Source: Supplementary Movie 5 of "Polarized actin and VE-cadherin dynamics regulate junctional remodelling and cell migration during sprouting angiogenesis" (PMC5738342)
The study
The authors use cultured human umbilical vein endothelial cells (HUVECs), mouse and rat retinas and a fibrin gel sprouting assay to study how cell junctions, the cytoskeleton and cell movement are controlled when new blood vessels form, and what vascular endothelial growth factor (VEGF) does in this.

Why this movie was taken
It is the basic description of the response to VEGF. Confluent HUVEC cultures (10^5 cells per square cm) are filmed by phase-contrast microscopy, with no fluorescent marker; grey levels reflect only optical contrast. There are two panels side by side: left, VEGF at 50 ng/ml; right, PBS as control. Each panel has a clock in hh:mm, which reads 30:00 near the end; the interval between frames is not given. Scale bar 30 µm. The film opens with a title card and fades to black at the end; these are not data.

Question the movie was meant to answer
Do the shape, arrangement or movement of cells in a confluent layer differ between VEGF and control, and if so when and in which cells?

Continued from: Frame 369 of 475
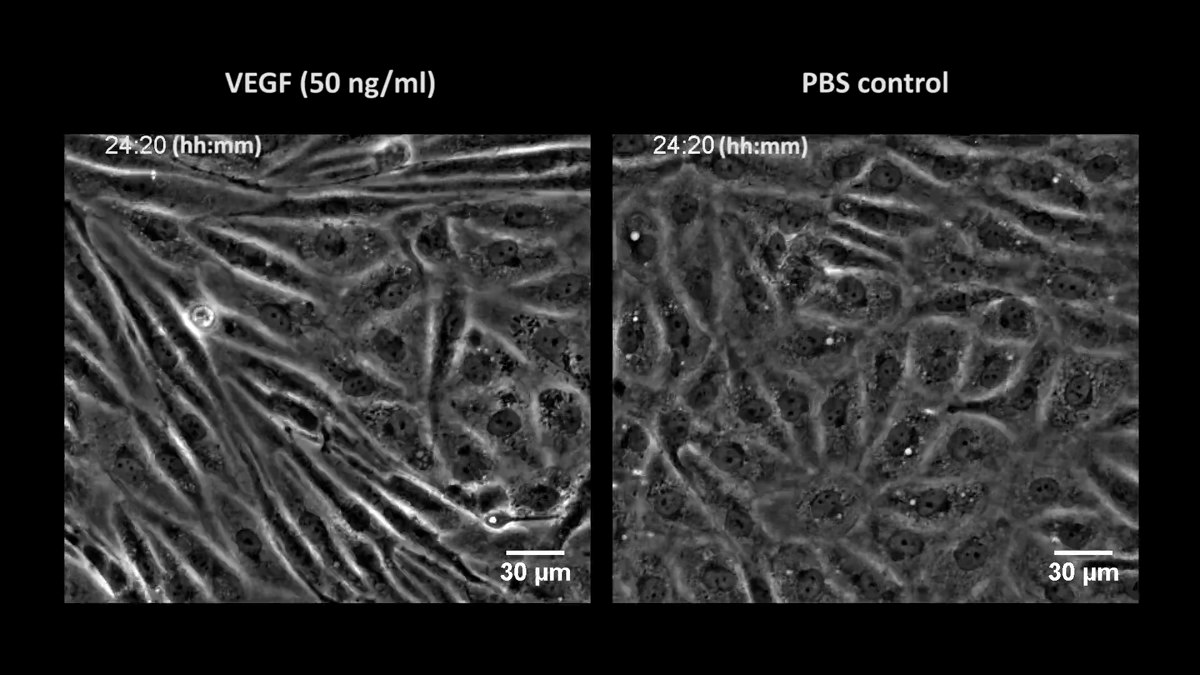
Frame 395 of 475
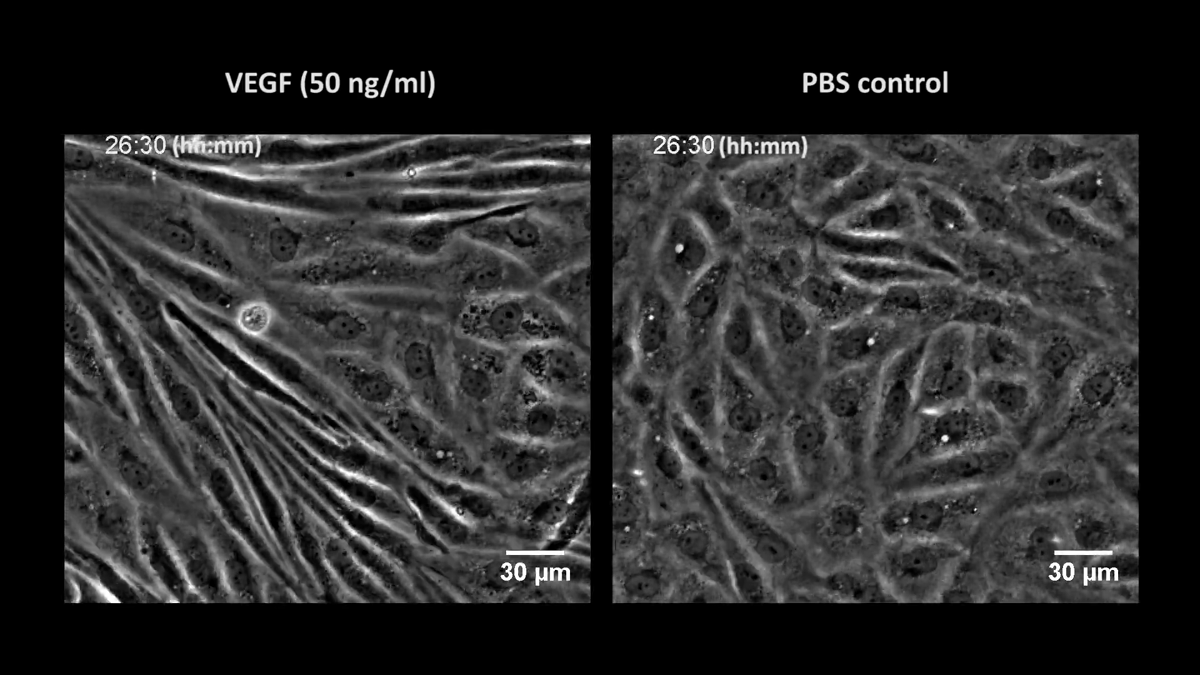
Spindles at the inner edge of the VEGF-treated oblique stream keep advancing toward the wedge's apex. The front ends of a few squeezed cells extend by very roughly 40 µm, mainly after 25:00, and by 26:30 their neighbours are packed into long, narrow files. The stream does not travel as one: net flow is about 5 µm/h toward the apex at the inner edge but about 14 µm/h away from it on the outer side. Protrusion at the poles, with junctions sliding along the flanks, probably drives this, though at the tips lengthening cannot be separated from whole-cell travel.

The rounded cell goes about 10 µm toward the apex until 25:20, then nearly 40 µm back into the wedge while the spindles keep advancing, so the inner edge does not simply carry it.

Inside the wedge, the lone spindle withdraws its long tail and is broad again by 26:30. Some cells beside the newer band meanwhile lengthen parallel to it, whereas apex cells widen. Elongation thus seems to last better among aligned neighbours, perhaps through shared junctional tension.

PBS cells also form a small spindle fan by 25:40, but it remains short among polygonal neighbours.

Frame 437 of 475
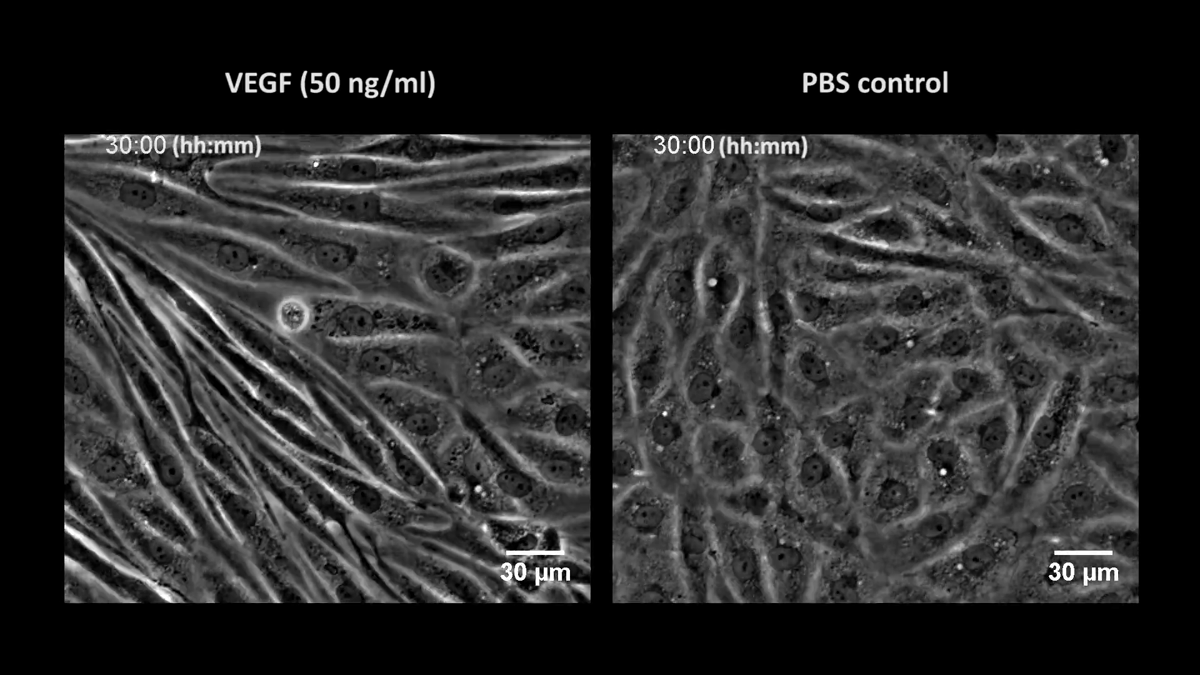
Cells in the VEGF-treated sheet keep sliding past one another in opposite directions, now inside the wedge too. One cell full of dark granules, probably remains of the broken-up round cell, carries its nucleus nearly 80 µm toward the apex in 3.5 hours (roughly 22 µm/h), lengthening along its path. Two broad cells between it and the newer band turn back after about 27:30 and shift roughly 25–35 µm the other way, so drift cannot explain this. Polar protrusion with VE-cadherin turnover along the flanks probably allows it.

The oblique stream's inner spindles still flow toward the apex on average, but the front tips slip back very roughly 15 µm by 28:30, and from 28:50 a dark, branched strip among them is displaced away from it, with pale, smooth areas alongside. This may be a squeezed or retracting cell beside small gaps. Streams therefore share an axis but not a single direction. From 27:30 the rounded cell shifts away from the apex with the broad cells, perhaps riding on them.

PBS cells keep remodelling too: the small fan persists as a few narrow cells, while another convergence near 28:10 loosens. By 30:00 long-range alignment, rather than elongation or motility alone, remains VEGF's clearest difference in this one pair of fields.

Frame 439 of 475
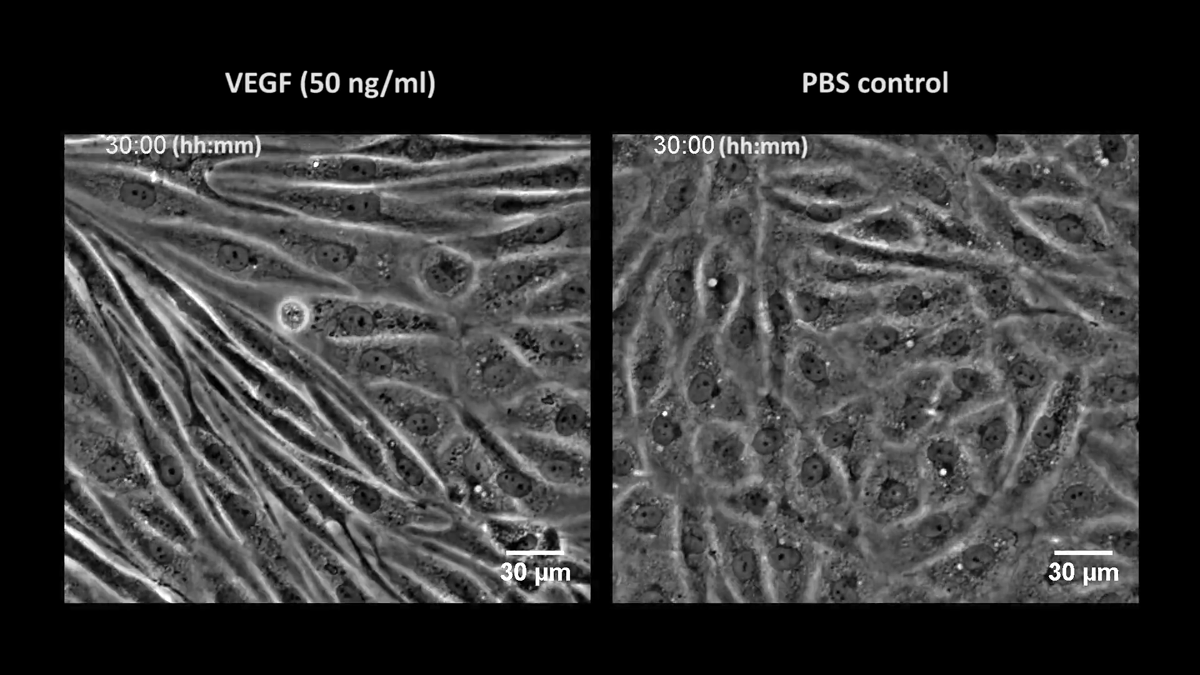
Neither endothelial sheet changes here, because the clock stays at 30:00 and the film is holding its last image. Nuclei, bright cell flanks and even the loose rounded cell keep their positions in both cultures. Earlier, the most mobile nuclei shifted several µm within ten minutes, so this stillness means that no time has passed, not that the cells have stopped migrating or their junctions have locked.

The held image is therefore only the endpoint already described: long, aligned VEGF-treated spindles flank a wedge of broader cells, while PBS cells show shorter, local alignments among mostly polygonal neighbours. It cannot show whether the VEGF pattern would persist, spread or relax after 30 hours.

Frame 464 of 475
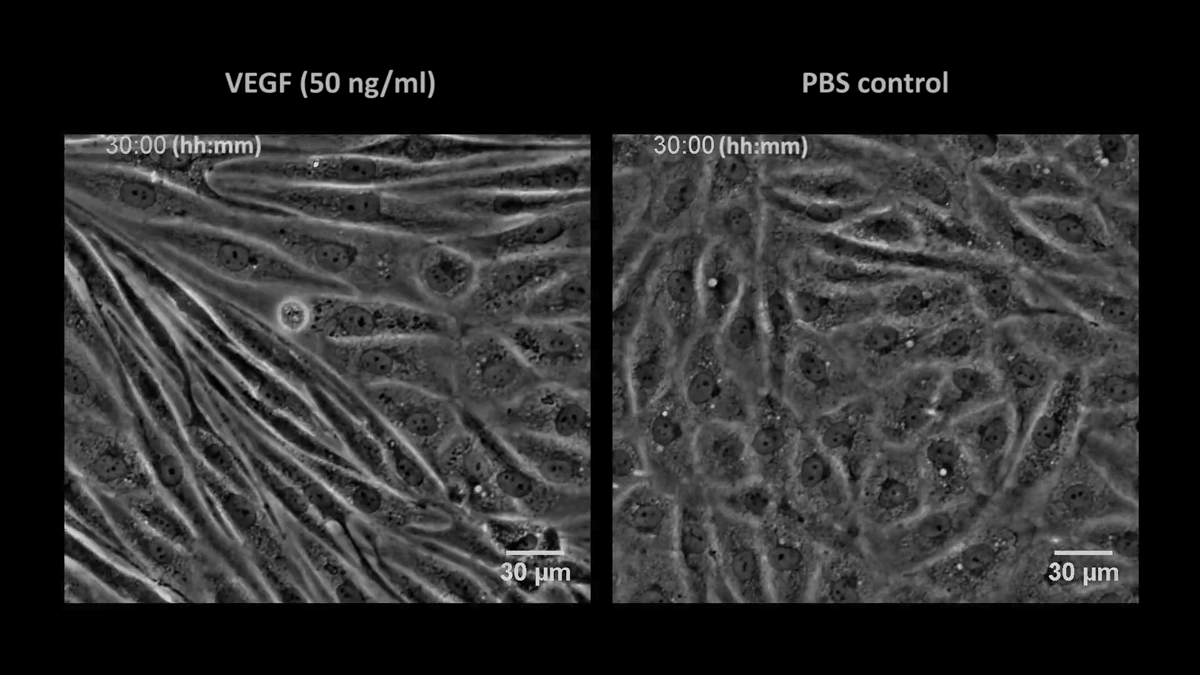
Neither endothelial sheet changes, because the clock still reads 30:00 and the film is fading out on its last image. Spindles, wedge cells and even the loose rounded cell keep their places, and the dimming affects the labels and both cultures alike, so it does not mean that cells are flattening or losing their bright, thick edges.

The 30-hour record therefore ends with an answer of degree. Both cultures elongate, shuffle and squeeze locally, but the VEGF-treated cells build longer, tighter streams that last for hours, with broad cells still between them. Sustained VEGFR2 signalling, acting on actin and VE-cadherin turnover, probably favours this, though phase contrast shows neither molecule. Some VEGF-treated cells clearly travel along their long axis, yet neighbours move in opposite directions, so the authors' "directed migration" is supported here as movement along shared axes, not as one common heading. One field per condition, with some alignment at the start under VEGF, cannot settle how general this is.

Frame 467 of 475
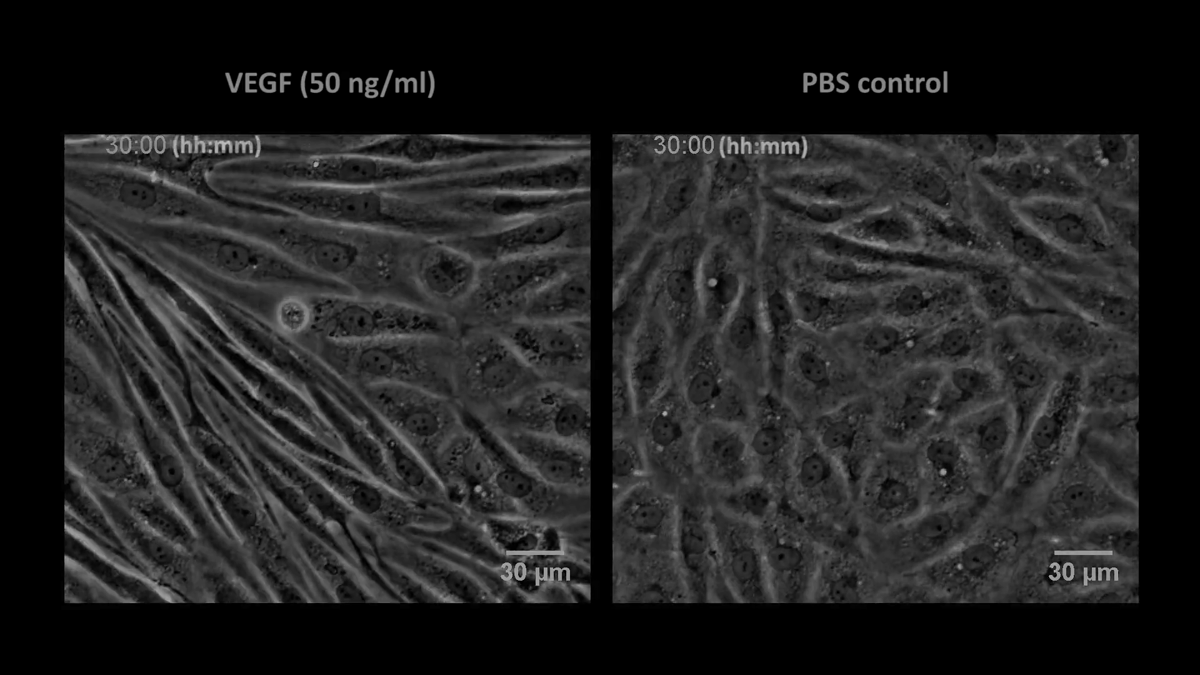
Neither endothelial sheet changes here: the clock stays at 30:00, and spindles, broad wedge cells and the loose rounded cell all keep their places while the held image fades further. Cells and labels dim together in both cultures, so the weaker bright flanks do not mean that cells are flattening, rounding up or loosening their junctions.

This adds no evidence about VEGF. The endpoint remains long, aligned spindles beside broader cells under VEGF, against short, local alignments among mostly polygonal cells in PBS, and whether that pattern would last beyond 30 hours stays unknown.

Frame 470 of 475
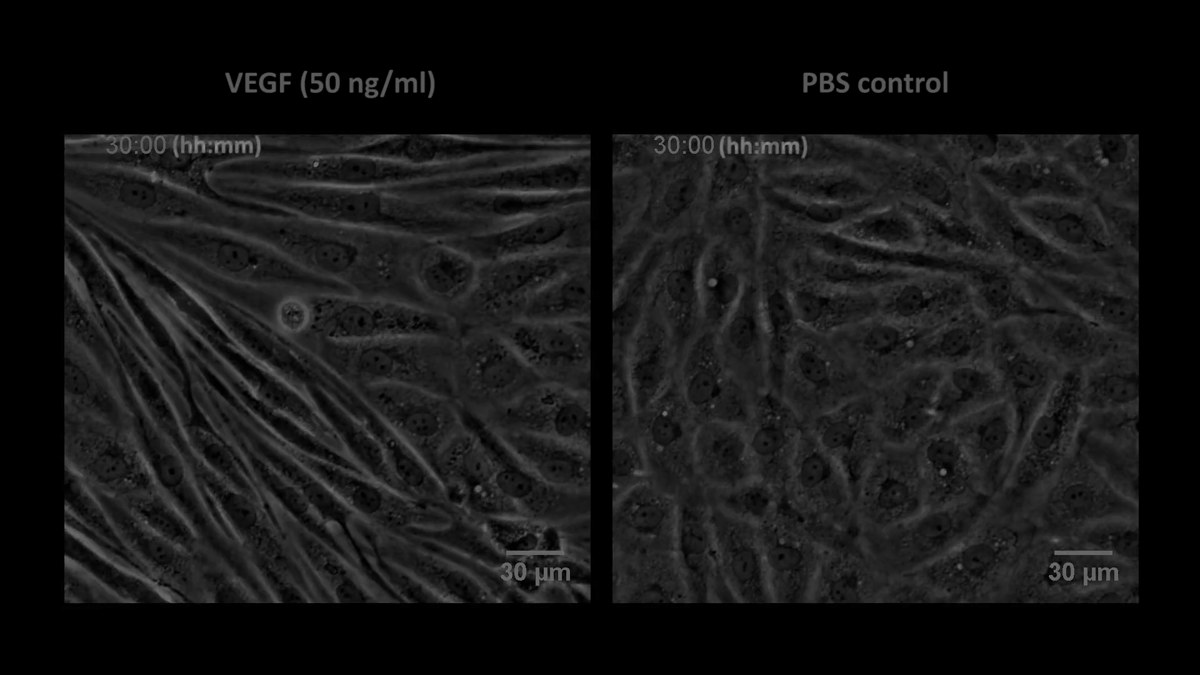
Neither endothelial sheet changes over this interval: the clock still reads 30:00, and the VEGF-treated spindles, the broad wedge cells, the loose rounded cell and the PBS cells all keep their places and outlines while the held image fades further. The bright flanks dim together with the labels, so this says nothing about cell thickness, junctions or survival.

The biological record therefore stops at 30:00, and the conclusion stands as one of degree: longer, more lasting alignment under VEGF, with local elongation and shuffling in both cultures. What holds the streams together, probably actin bundling and VE-cadherin turnover downstream of VEGFR2, cannot be tested without labels for those proteins.

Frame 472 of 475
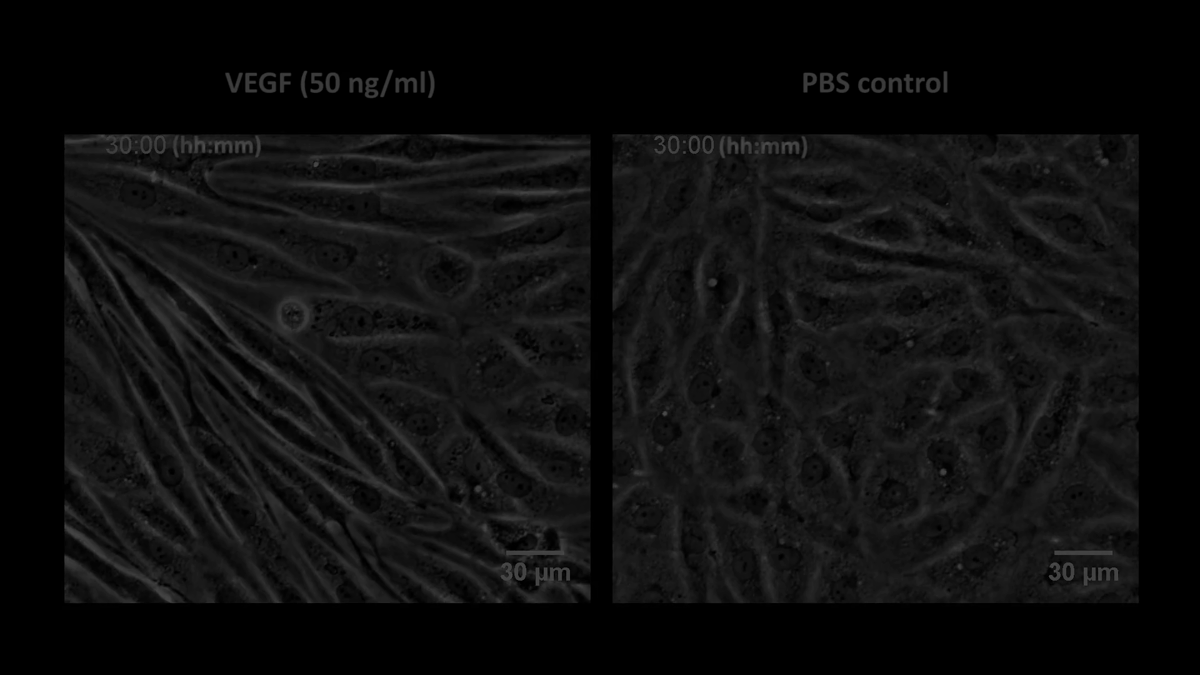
Neither endothelial sheet changes over this interval: the clock still reads 30:00, and the VEGF-treated spindles, the broad cells in the wedge, the loose rounded cell and the PBS cells keep their positions and outlines as the held image fades further. Cells and labels dim together, so the fainter flanks and nuclei do not report thinning, junction loss or death.

No biological time has passed, so this adds nothing for or against a VEGF effect. The evidence remains the 30-hour record: both cultures elongate and shuffle, but the VEGF-treated cells build longer, more lasting streams in this one pair of fields.

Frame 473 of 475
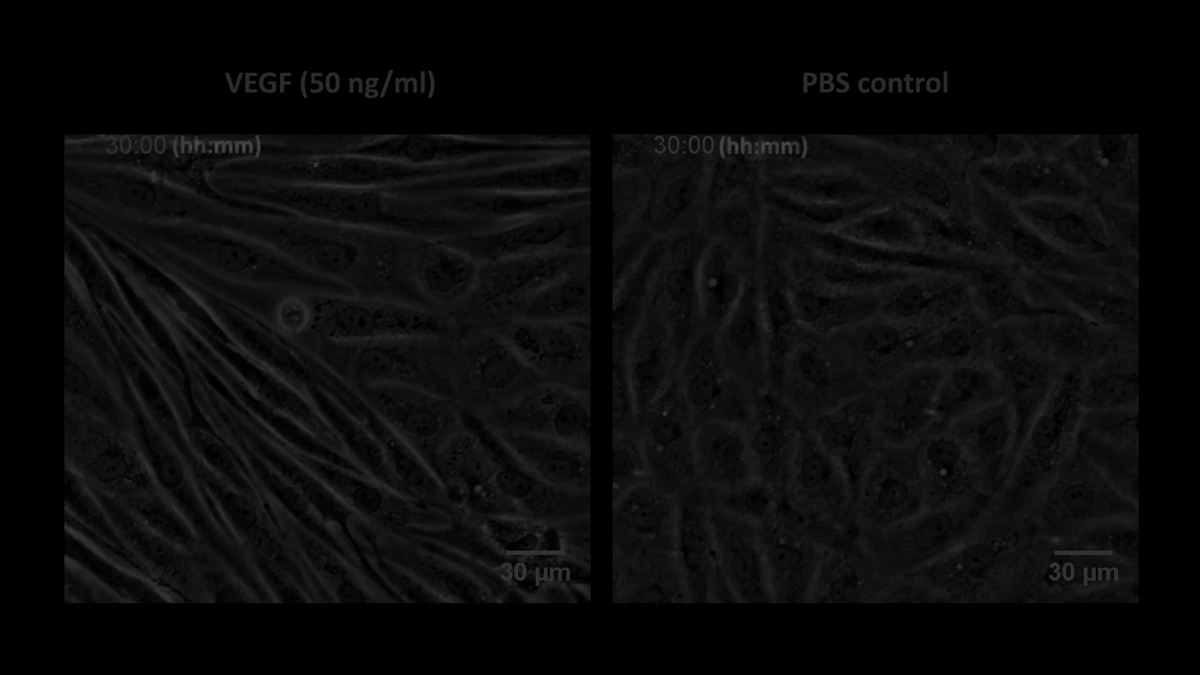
Neither endothelial sheet changes over this interval: the clock still reads 30:00, and the VEGF-treated spindles, the broad wedge cells, the loose rounded cell and the PBS cells all keep their positions and outlines. Cells and labels dim together as the held image fades, so the fainter flanks and nuclei do not report flattening, junction loss or death.

No biological time has passed, so the conclusion is unchanged: VEGF-treated cells end in longer, more extensive streams, while PBS cells align only over short distances, in one field each. Whether VEGFR2-driven actin bundling and VE-cadherin turnover maintain those streams remains a guess that this unlabelled film cannot test.

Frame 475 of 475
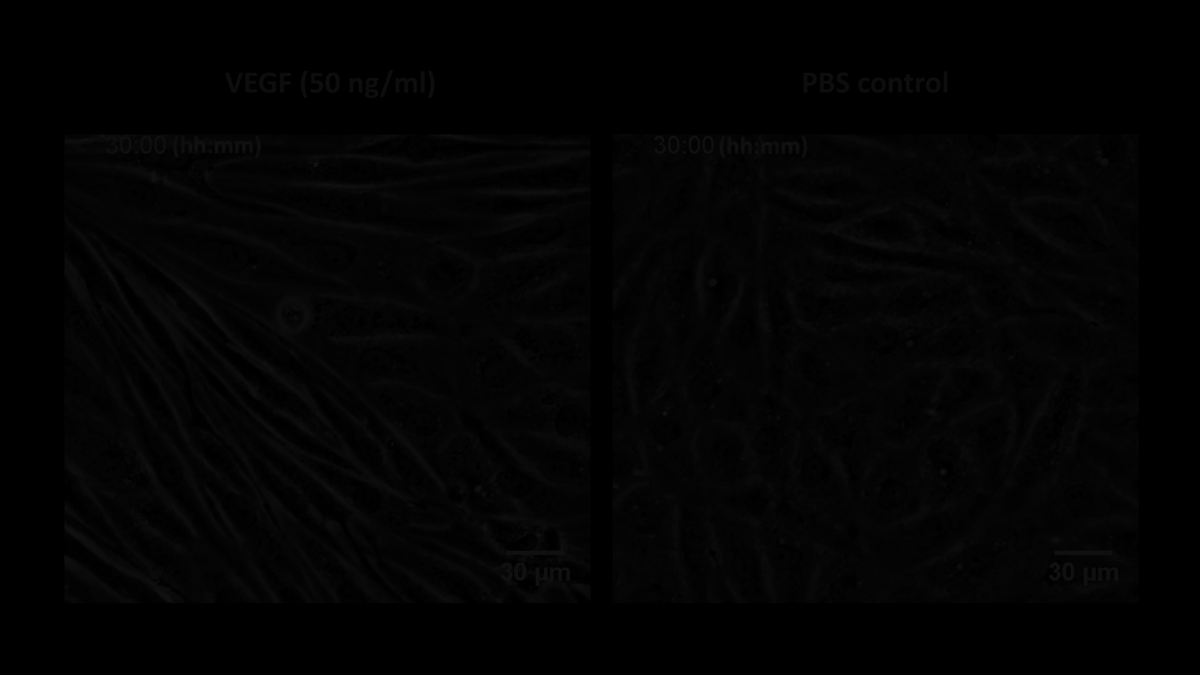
Neither endothelial sheet changes in these last frames: the clock still reads 30:00, and the VEGF-treated spindles, the broad wedge cells, the loose rounded cell and the PBS cells keep their positions and outlines. Cells and labels fade together toward black, so the dimming reports nothing about cell thickness, junctions or survival.

The film thus closes on the 30-hour endpoint. Cells in both confluent cultures elongate, squeeze and slide past neighbours, but the VEGF-treated cells build longer streams that last for hours, beside cells that stay broad. Some travel along the shared axes, in opposing directions, so alignment is better supported than a common heading. Sustained VEGFR2 signalling through actin and VE-cadherin turnover probably underlies this. Testing that would need labelled proteins, and more fields would be needed to separate VEGF's effect from the alignment already present at the start.

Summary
Endothelial cells in a closed sheet stay joined, in other work mainly through VE-cadherin, while actin-driven protrusion and contraction let them change shape and slide past neighbours. Both cultures did this from the start, from mostly polygonal sheets with some narrow cells. With VEGF, local groups of spindles appeared by 01:50–05:10, at first reversibly, and formed a lasting oblique stream by about 10:10. The stream widened after 15:10, its outer cells flowing along the axis at roughly 19 µm/h, and by 19:40 a newer band on a second axis met it in a wedge. Its disordered far end was repacked by 22:50. Spindles at its inner edge then advanced toward the wedge's apex until 26:30, while deeper cells moved the other way. By 30:00 long bundles flanked cells that were still broad. One cell blebbed and rounded up at 14:00–14:10, probably by apoptosis, and remains of another round cell were probably taken up by wedge cells. PBS cells aligned, squeezed and relaxed locally. VEGFR2 signalling through actin and junction turnover probably stabilises elongation, but no molecule was labelled. The clock stops at 30:00, so the final fade adds nothing.

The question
Partly answered. Shape and arrangement differ: a local alignment index (0 random, 1 parallel) starts equal at about 0.2, then reaches 0.44 under VEGF and 0.30 in PBS at 10 h (frame 199), and 0.64 against 0.33 at 30 h (frame 437). The difference is suggestive from about 4–5 h (frame 139). The response is regional, because wedge cells stay mostly broad. Movement differs less: local speed averages about 16 µm/h under VEGF and 12 µm/h in PBS, but the VEGF field was already faster in the first ten minutes and no frame precedes VEGF. Motion follows the cells' long axes more strongly under VEGF, yet neighbours go in opposite directions, so "directed migration" means a shared axis and not one heading. This film has one field per condition. In the study's siRNA film (Supplementary Movie 6), VEGF-treated control cells also become aligned while VEGFR2-depleted ones hardly do, which supports a receptor-dependent effect.

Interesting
1. The oblique stream carries two-way traffic. From about 20 h its inner edge flows toward the apex at about 4–9 µm/h while, until about 26:30, its outer side flows away at about 5–14 µm/h. Antiparallel endothelial streams are known on grooved substrates (PMC9120158); here neighbours may provide the axis. Confidence is good for the motion and low for the cause. Test: label nuclei and Golgi to see whether opposed cells are oppositely polarised.

2. Aligned neighbours seem to keep each other long. A lone wedge spindle formed from about 23:30 and was broad again by 26:30, and broad cells persist beside streams in the same VEGF. Junctional tension or crowding could stabilise shape, or cells may differ in VEGFR2 or Notch state. Confidence is moderate, from few cells. Test: track shape against neighbour alignment, with mosaic VE-cadherin knockdown and VEGFR2 and Notch reporters.

3. Wedge cells may clear a dead neighbour. A loose round cell lodged among them, dark granules appeared at its remains from 20:40, and by 24:20 about four cells held such granules beside their nuclei; one then migrated nearly 80 µm. Endothelial cells can engulf apoptotic cells (PMC5712531). Confidence is moderate, since part of the event lies at the field's edge. Test: annexin V and a pH-sensitive dye on added dead cells, comparing VEGF with PBS.

